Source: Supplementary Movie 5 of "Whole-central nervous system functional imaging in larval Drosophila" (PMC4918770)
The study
The authors build a fast multi-view light-sheet microscope and analysis tools to record neural activity throughout the central nervous system (CNS: brain lobes, suboesophageal ganglion and ventral nerve cord) dissected from third-instar Drosophila larvae. The isolated CNS, without muscles or sensory input, can still produce motor patterns (fictive behaviour).

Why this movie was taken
It shows a two-photon recording (940 nm, about 2 volumes per second) in three dimensions. The CNS is embedded in agarose in saline; no stimulus is described. All neurons express the calcium sensor GCaMP6s (57C10-GAL4, UAS-GCaMP6s). Grey is baseline GCaMP6s fluorescence, gamma-corrected to show anatomy; black-red-yellow-white is ΔF/F, the relative rise in fluorescence (brighter means a larger calcium rise). Single panel: a volume rendering that rotates at varying speed, so shape changes can come from the turning view. The printed clock counts from imaging onset, from 799.24 to 904.32 s; frames average about 0.47 s apart. Grid cells are 50 µm.

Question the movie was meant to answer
Where in the CNS does calcium activity change, and how is it organised in space and time?

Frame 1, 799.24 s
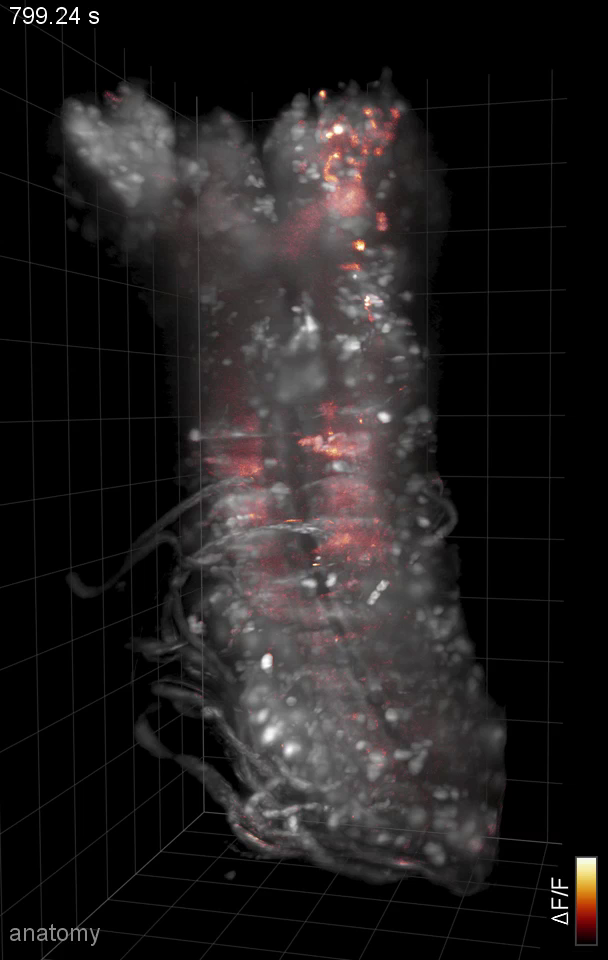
The isolated larval CNS keeps its two brain lobes, the suboesophageal ganglion and the segmented ventral nerve cord, with cut peripheral nerves trailing from the cord. Neuronal cell bodies form an outer rind around the neuropil, where axons and dendrites make synapses. In the intact larva, each cord segment's motor neurons drive the muscles of one body segment, and interneurons coordinate neighbouring segments and the two sides. Other work shows that this circuitry makes rhythm without sensory feedback: waves running from tail to head correspond to forward crawling, waves running from head to tail to backward crawling, and left-right asymmetric anterior activity to turning. GCaMP6s reports calcium entering active neurons, but it decays slowly, so single spikes are not resolved. The recording asks which regions become active together or in sequence.

The CNS is already spontaneously active. Neuropil on both sides of the midline in the anterior to middle cord shows raised ΔF/F in segmentally spaced patches, somewhat stronger on one side, while the posterior cord is mostly quiet. One brain lobe has many active, cell-sized spots and a diffuse neuropil signal; the other is nearly silent, although the viewing angle may exaggerate this difference. The cord may be partway through a motor wave or in an asymmetric anterior bout, but one frame cannot give direction.

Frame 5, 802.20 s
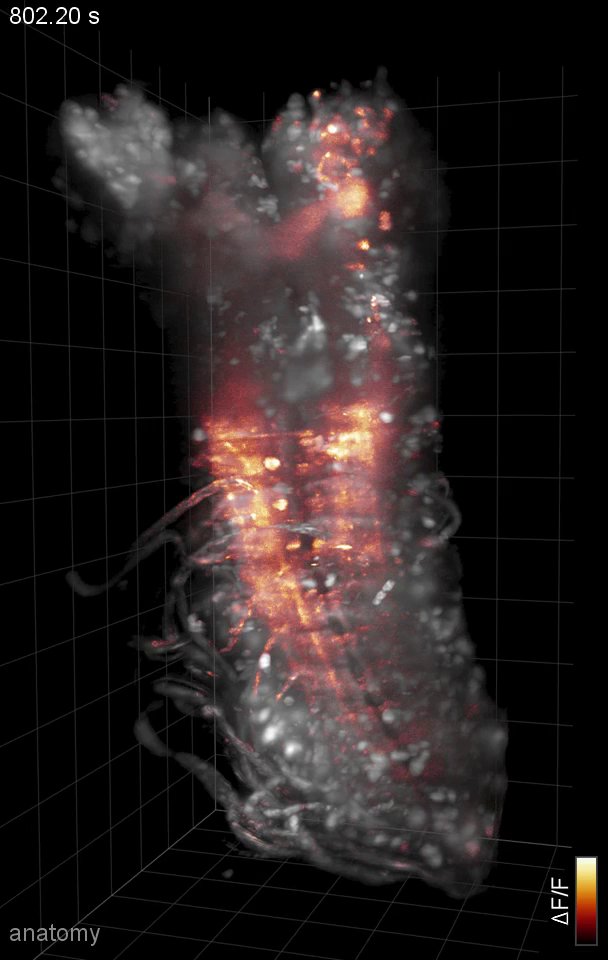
The cord has moved into a strong, largely bilateral bout. Over 3 s, calcium rises in the neuropil of several anterior and middle segments almost together, and the front segments stay bright while weaker activity extends tailward. This looks more like broad co-recruitment than a narrow travelling wave, although slow GCaMP6s decay could hide an early head-to-tail sequence.

The side that was weaker at first catches up and now carries activity further back, including a longitudinal tract, which may carry signals between segments. On that side, fine processes running outward and the base of a peripheral nerve also light up. These are probably motor axons, so the bout likely reaches motor output. Several cell bodies near the midline switch on, some apparently paired across it.

Neuropil of the active brain lobe and the band leading toward the midline brighten over the same period, while the other lobe stays quiet. Brain and cord may share drive, but the timing does not show which leads.

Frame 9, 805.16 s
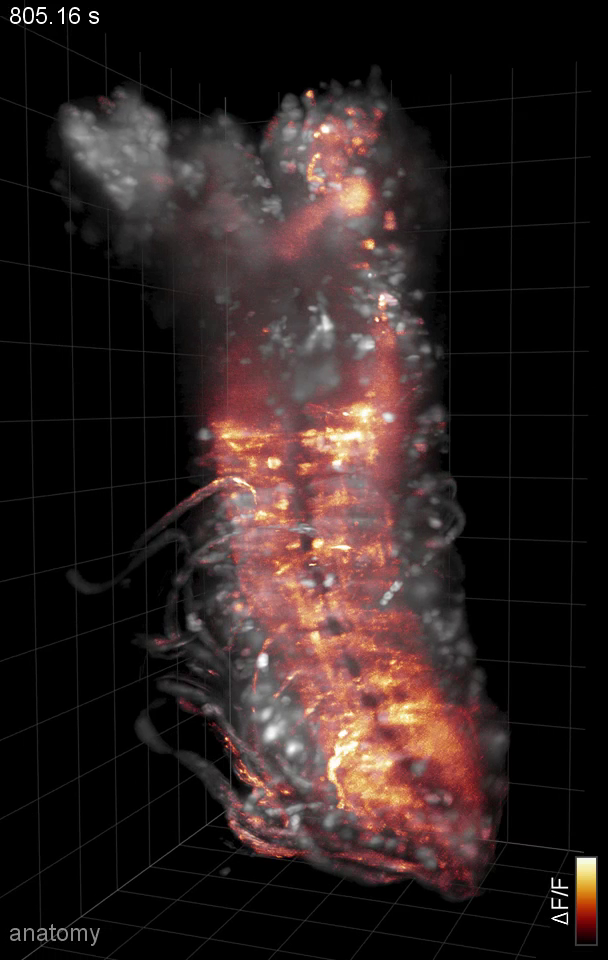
The tail end of the cord now fires strongly, and activity shifts from the middle segments to the posterior ones. The posterior neuropil is still quiet at about 803 s. Within the next second it switches on across several segments and both sides, then climbs steeply to 805 s. One lateral process near the tail lights up early, and the posterior nerves brighten as the neuropil intensifies. These nerves probably contain firing motor axons, so the command likely reaches motor output.

The middle neuropil fades on the side that led there, while the foremost segments stay bright. This could be the tailward end of a backward-type sequence or the posterior start of a forward wave. The nearly joint onset does not settle it, but activity moving headward next would favour a forward wave. The longitudinal tract was active before the tail, so it may have carried a descending signal. The active brain lobe shows no matching surge, so the tail's recruitment probably depends mainly on cord circuits.

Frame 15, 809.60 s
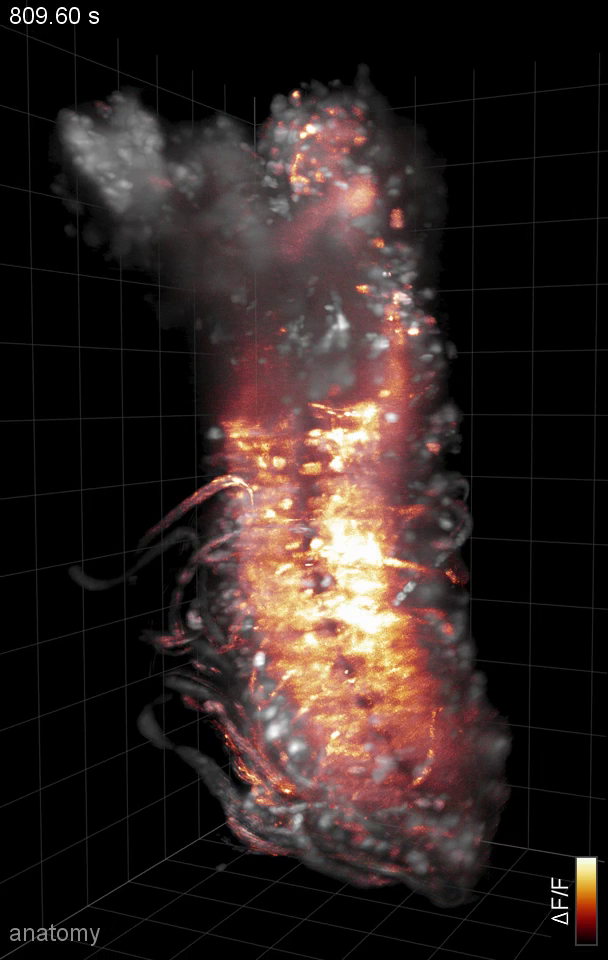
The cord is running a forward-crawling-type wave. Over about 4 s, the peak of neuropil calcium leaves the tail and climbs headward segment by segment, reaching the middle cord while the tail dims. This headward sequence favours reading the earlier tail activity as the start of a forward wave rather than the end of a backward one. Each active segment probably excites the one ahead, while inhibition helps end firing behind; slow GCaMP6s decay broadens the trailing edge.

The wave strengthens as it travels, especially after 808 s, and becomes lopsided, with the strongest middle-segment signal on the side of the active brain lobe. There, a lateral process lights up as the peak arrives, probably motor axons leaving the cord. Near the tail, one process fades as another on the opposite side brightens late, so not every neuron follows the main peak.

The front segments were already active before the wave reached them, and the brain lobe shows no matching surge, consistent with propagation within the cord.

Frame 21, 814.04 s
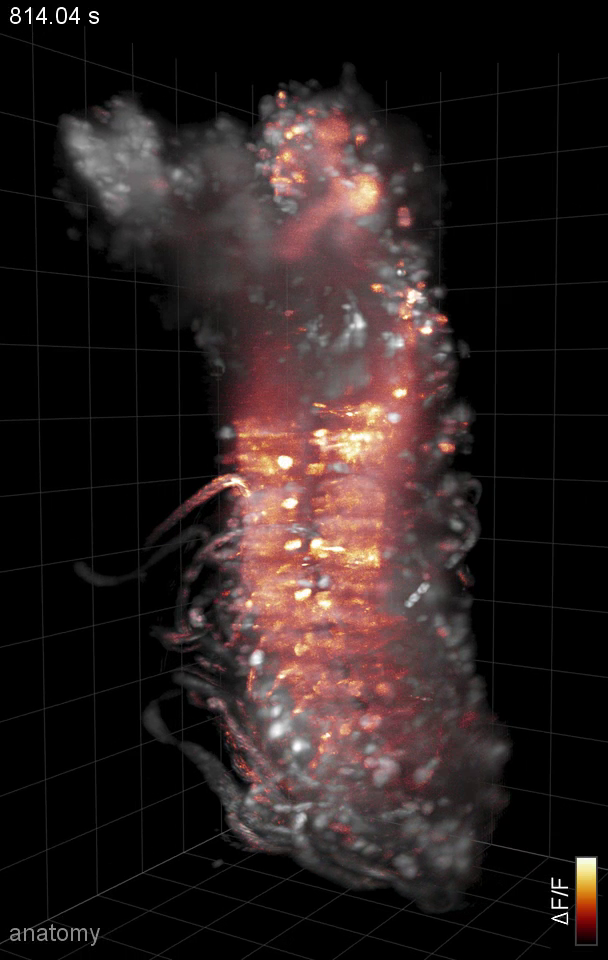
The motor wave weakens as it runs into the front half of the cord, and the network then relaxes. As the main peak arrives in the middle segments at about 809.6 to 810.3 s, the segments ahead of it step up almost together on the active-lobe side. The front segments stay at that slightly raised level while everything behind them falls, so the wave reaches the front, but as a small, nearly joint rise on top of earlier activity rather than as a distinct peak.

Neuropil calcium behind the front falls mostly in place, fastest from about 810 to 812 s, with posterior segments dimming furthest. The left-right imbalance shrinks, and the lateral process that lit up with the peak fades by about 811 s, suggesting that motor output there has dropped. Since GCaMP6s clears slowly, firing probably stopped before the glow faded.

Against this decline, several cell bodies beside the midline, repeated along the segments, brighten and stay bright. They may fire late, perhaps helping to end or reset the wave, or their somatic calcium may simply lag behind their neurites. Neuropil at the base of the active brain lobe also brightens gradually, so brain activity need not follow the cord's decline.

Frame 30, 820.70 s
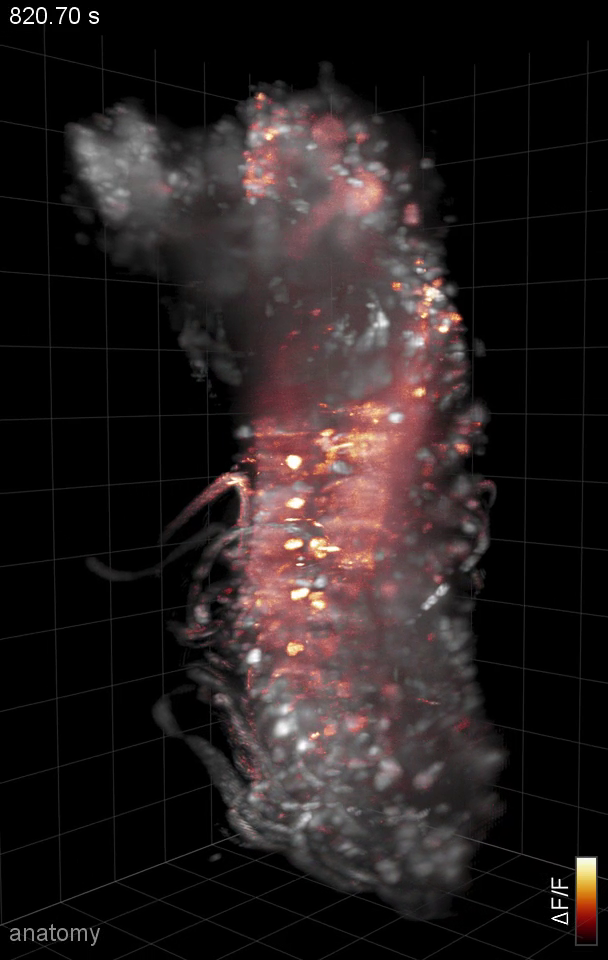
The cord settles into a lull, with no new wave starting. Neuropil calcium keeps falling in place and the tail returns close to baseline, so the posterior circuits are not being re-recruited. The decline is uneven: the middle and front segments on the active-lobe side hold their signal longer and brighten slightly at about 817.7 s before fading. That is probably a weak, mainly one-sided burst that failed to spread.

The cell bodies beside the midline barely dim while the neuropil around them fades. More than 6 s of persistence makes a brief somatic lag less likely and favours sustained firing, perhaps by modulatory neurons or ones that hold the network down. Slow clearance from the soma, hidden by a saturated display, remains possible.

The active brain lobe also declines, mainly after 817 s, including the bright neuropil at its base and the band toward the midline. Brain activity therefore outlasted the motor wave, then fell as the cord quieted, consistent with loosely shared drive, though it does not prove coupling.

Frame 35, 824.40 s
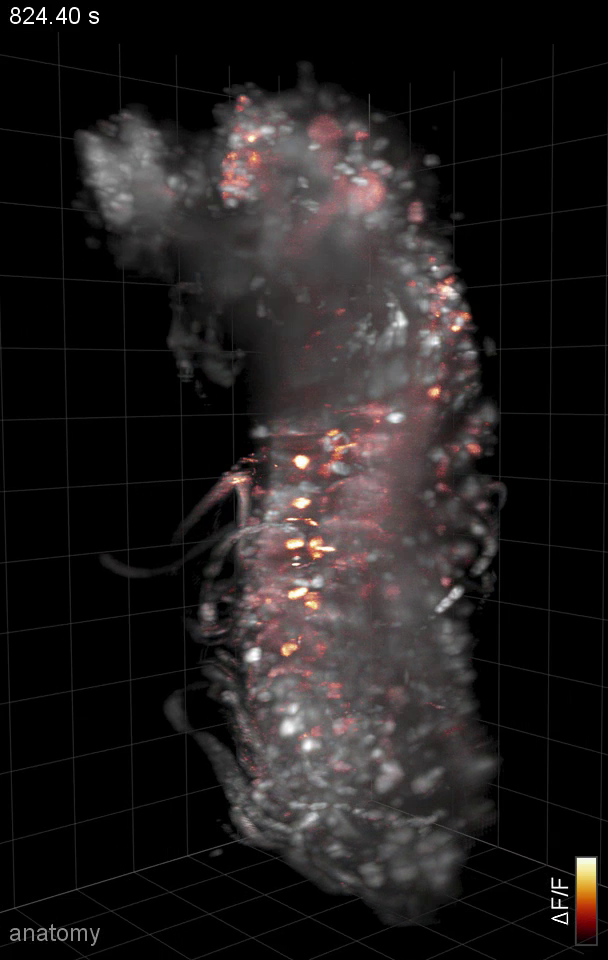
The cord sinks deeper into its pause between motor bouts. Neuropil calcium in the front and middle segments falls steadily and in place, most visibly from about 821.5 to 823.7 s, and the tail stays quiet. The side that held the weak burst loses most, along with its longitudinal tract, so the left-right imbalance largely disappears. With no moving peak, this looks like synaptic drive being withdrawn across segments together, with GCaMP6s clearing behind it.

The cell bodies beside the midline dim only slightly, now more than 10 s after the wave. Such a gap from the surrounding neuropil strengthens the case for continued firing, although slow somatic clearance is not excluded. One anterior nerve base also stays bright, so some axons may remain active, or simply clear calcium slowly.

The active lobe's basal neuropil and midline-directed band brighten modestly around 821.5–822 s, then fade. The cord shows no matching rise, so this brain activity does not evidently restart motor output.

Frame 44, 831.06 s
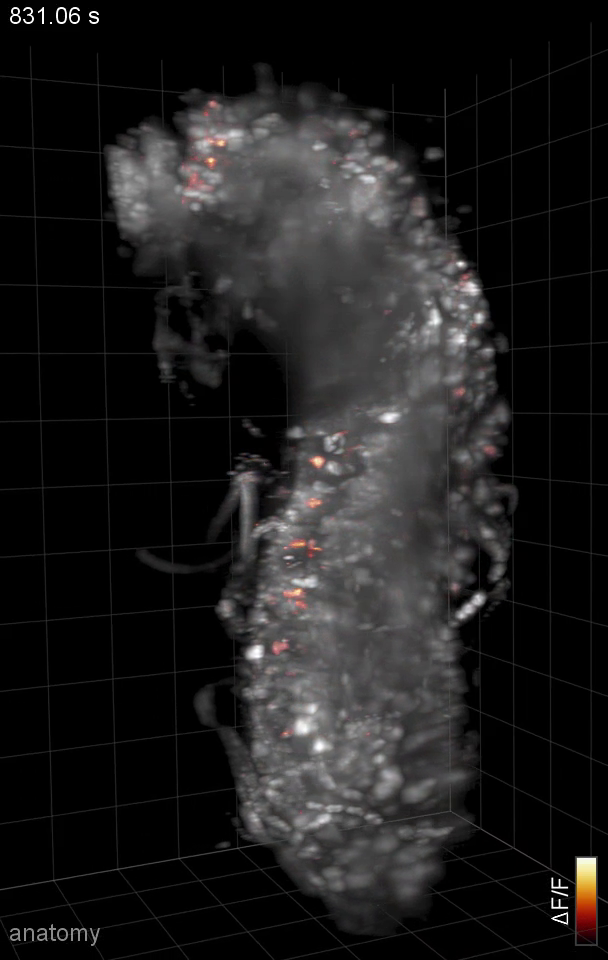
The CNS reaches its quietest state so far, with motor circuits in every cord segment near baseline. Residual neuropil calcium in the front and middle cord disappears mostly by about 826 to 827 s, without a moving peak. The active brain lobe's basal neuropil and midline-directed band hold on slightly longer, fading mainly between 826.5 and 829 s, so brain activity again outlasts the cord's. The anterior nerve base also dims to near baseline, suggesting that any remaining axonal firing there has stopped.

The cell bodies beside the midline now decline gradually and together across segments, though they remain the cord's clearest signal. This weakens my earlier case for sustained firing: their display was saturated, and cell bodies in the brain lobe likewise outlast nearby neuropil. Somata, with less membrane per volume than fine neurites, probably clear calcium more slowly. Tapering tonic firing remains possible, but they do not appear to be holding the network down, since it stays silent as they fade.

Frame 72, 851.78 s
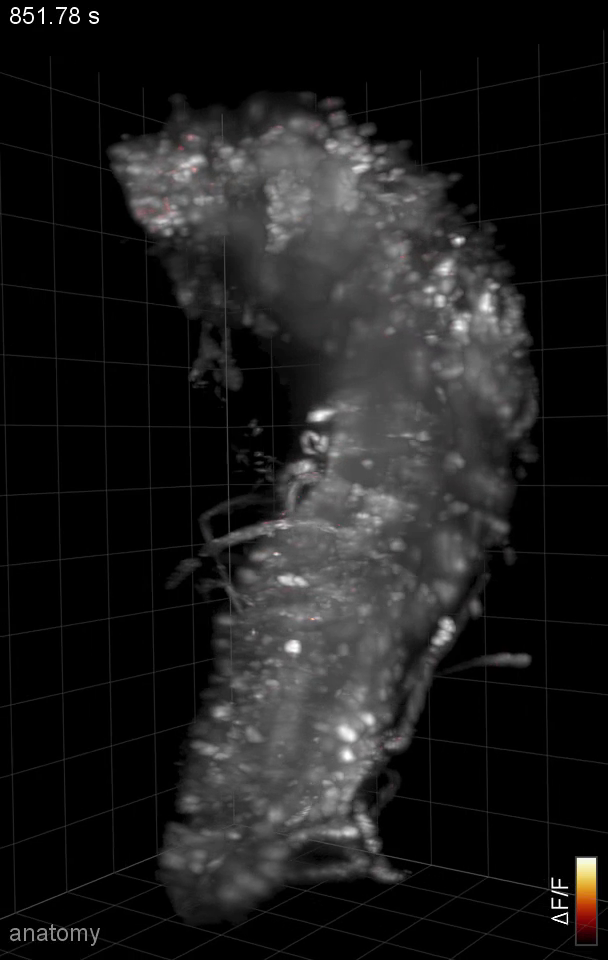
The motor network stays silent for the whole 20 s, so this is a true pause between bouts rather than a brief gap in the rhythm. No neuropil region in any cord segment rises, no wave starts at either end, and the nerves show no sustained signal above baseline.

The cell bodies beside the midline finish their decline, mostly by about 841 s. They remain near baseline as that surface turns back into view, so the loss is real. The cord stays silent for 10 s more, further evidence that they were not holding it down. Their fade, lasting over 25 s after the wave, is slow even for GCaMP6s, so their calcium itself probably cleared slowly or their firing tapered.

A few brain-lobe cell bodies keep a weak, dimming signal without recruiting neuropil. The cord probably lacks enough excitation to restart. In larval motor neurons, other work shows sodium-pump currents after intense firing can hyperpolarize cells for tens of seconds, which could contribute.

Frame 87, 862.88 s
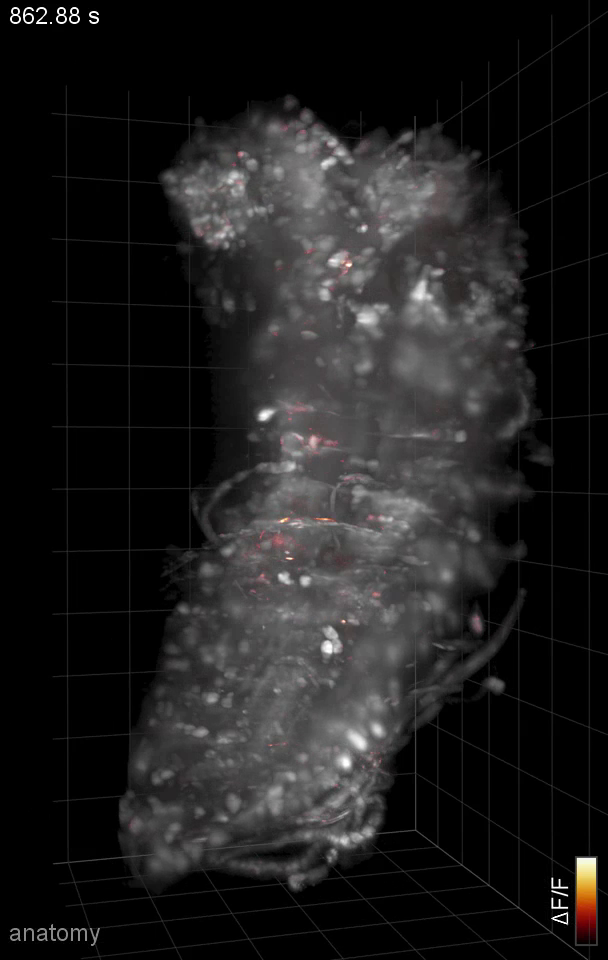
The pause is ending: excitation is returning to the front and middle cord, but no travelling wave has formed. From about 854 s a few points in the anterior cord become faintly active, and after about 859 s calcium rises faster in segmentally repeated patches near the midline and toward one side. A thin strand lying across the dorsal surface of the middle cord, which continues beyond the cord's edge like a nerve, lights up along part of its length, probably as a few axons in it start to fire before most of the neuropil. These structures were already in view, so the turning view does not explain the rise.

The posterior cord stays nearly quiet, unlike the tail-first start of the earlier forward wave. This looks more like the opening anterior bout, perhaps from a few neurons recovering excitability and gradually recruiting partners.

A small group of cell bodies between the brain lobes and the cord switches on around 861 s, and one lobe shows a faint diffuse rise. Both follow the first cord signals, so they do not evidently trigger the restart, although earlier descending input below detection remains possible.

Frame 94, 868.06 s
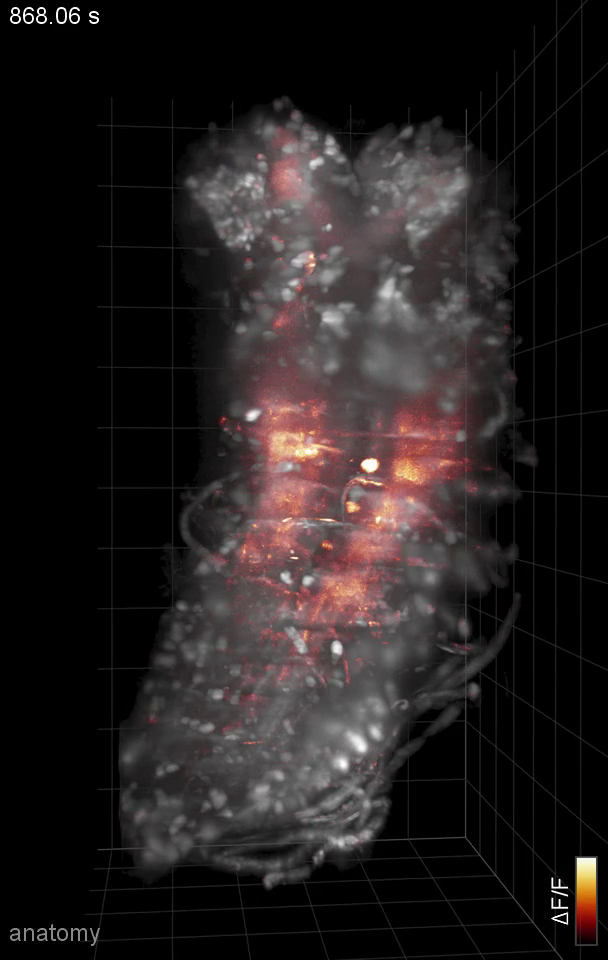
The cord breaks out of its pause with a fast, bilateral bout in the front and middle segments. Activity barely changes until about 864.4 s, then neuropil on both sides switches on together by 865.8 s and climbs steeply to 868 s. This threshold-like onset suggests that recurrent excitation took over once enough neurons were active, rather than the steady build-up I suggested earlier. Weaker activity spreads tailward while the tail stays quiet, so this resembles the 802 s bout more than a forward wave.

A cell body near the midline lights up around 866.6 s and soon saturates; others further back follow by 868 s. They trail the neuropil, so they are probably recruited by the bout rather than starting it. If they belong to the earlier persistent group, activation this early weakens the idea that they end waves.

Neuropil in one brain lobe and a strip toward the cord on that side also rise, later and more weakly. The signal may be ascending from the cord, though subthreshold descending drive remains possible.

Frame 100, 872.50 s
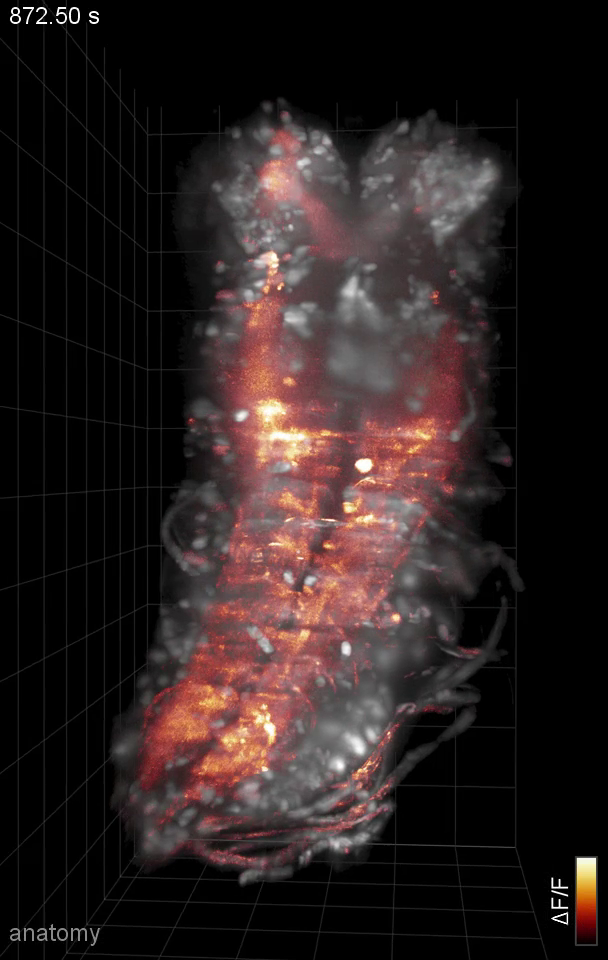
The cord now repeats the sequence that preceded its forward wave: an anterior bout, then abrupt recruitment of the tail. The front and middle segments hold their bilateral activity until about 870.3 s while the tail stays quiet. By 871 s posterior neuropil switches on across both sides, then climbs steeply to 872.5 s. The segments in between rise only weakly at about the same time, so the tail seems to ignite rather than receive a bright peak passed back segment by segment. A longitudinal process beside the midline is active earlier, and may carry descending excitation to a tail circuit with its own threshold.

Posterior nerves brighten just after the neuropil, probably as motor axons fire. A joint start on both sides of the tail is how fictive forward waves usually begin in other isolated larval CNSs, but about a quarter of such starts there led to no wave (PMC4637366). No headward movement is visible yet, so another forward wave is possible rather than assured.

Unlike last time, one brain lobe, its midline-directed band and the strip toward the cord also strengthen, beginning before the tail ignites. Descending drive could therefore contribute, though ascending feedback from the anterior bout remains equally plausible.

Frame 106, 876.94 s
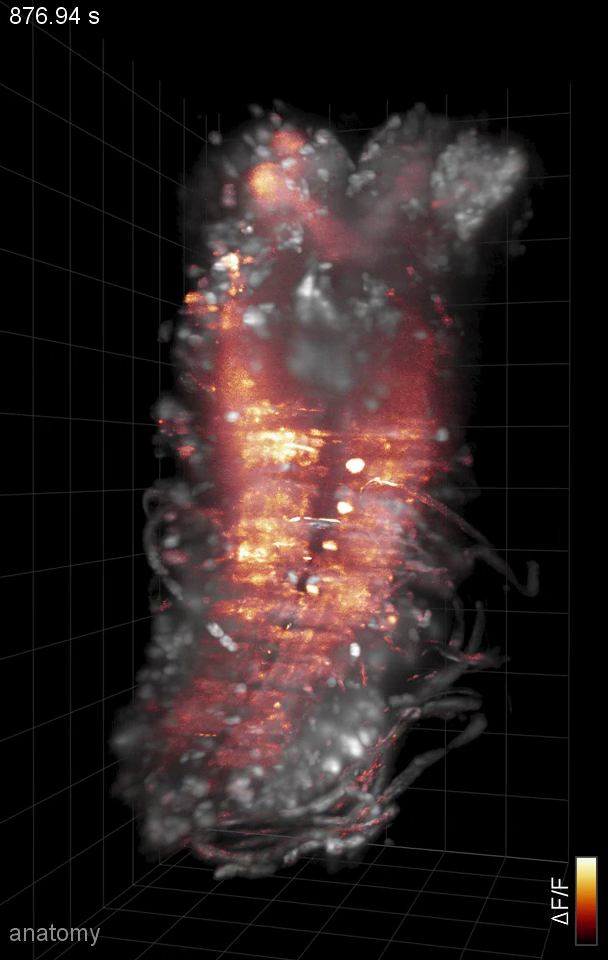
The tail's burst dies without launching a forward-type wave, and the front and middle cord break into a second, stronger bout. Tail neuropil calcium falls sharply between about 873 and 875 s and the posterior nerves dim. The segments just ahead of the tail fall with it, so no peak crosses them on the way forward. Instead the front segments jump first, from about 874 s, and the increase extends backward into the middle segments by about 876 to 877 s. Excitation from the tail may still have reached anterior circuits that were already primed, but the renewed anterior bout could equally be local or driven from the brain.

The strongest response is again on the side of the more active brain lobe. On the other side, a lateral process brightens and faint signal extends along a nerve, probably motor axons carrying output from the middle cord.

Cell bodies beside the midline progressively saturate, with one further back joining near 875.5 s. Their activation during successive phases suggests calcium accumulating with ongoing drive, rather than a wave-ending role. The active lobe's basal neuropil keeps strengthening together with the front of the cord, compatible with shared drive in either direction.

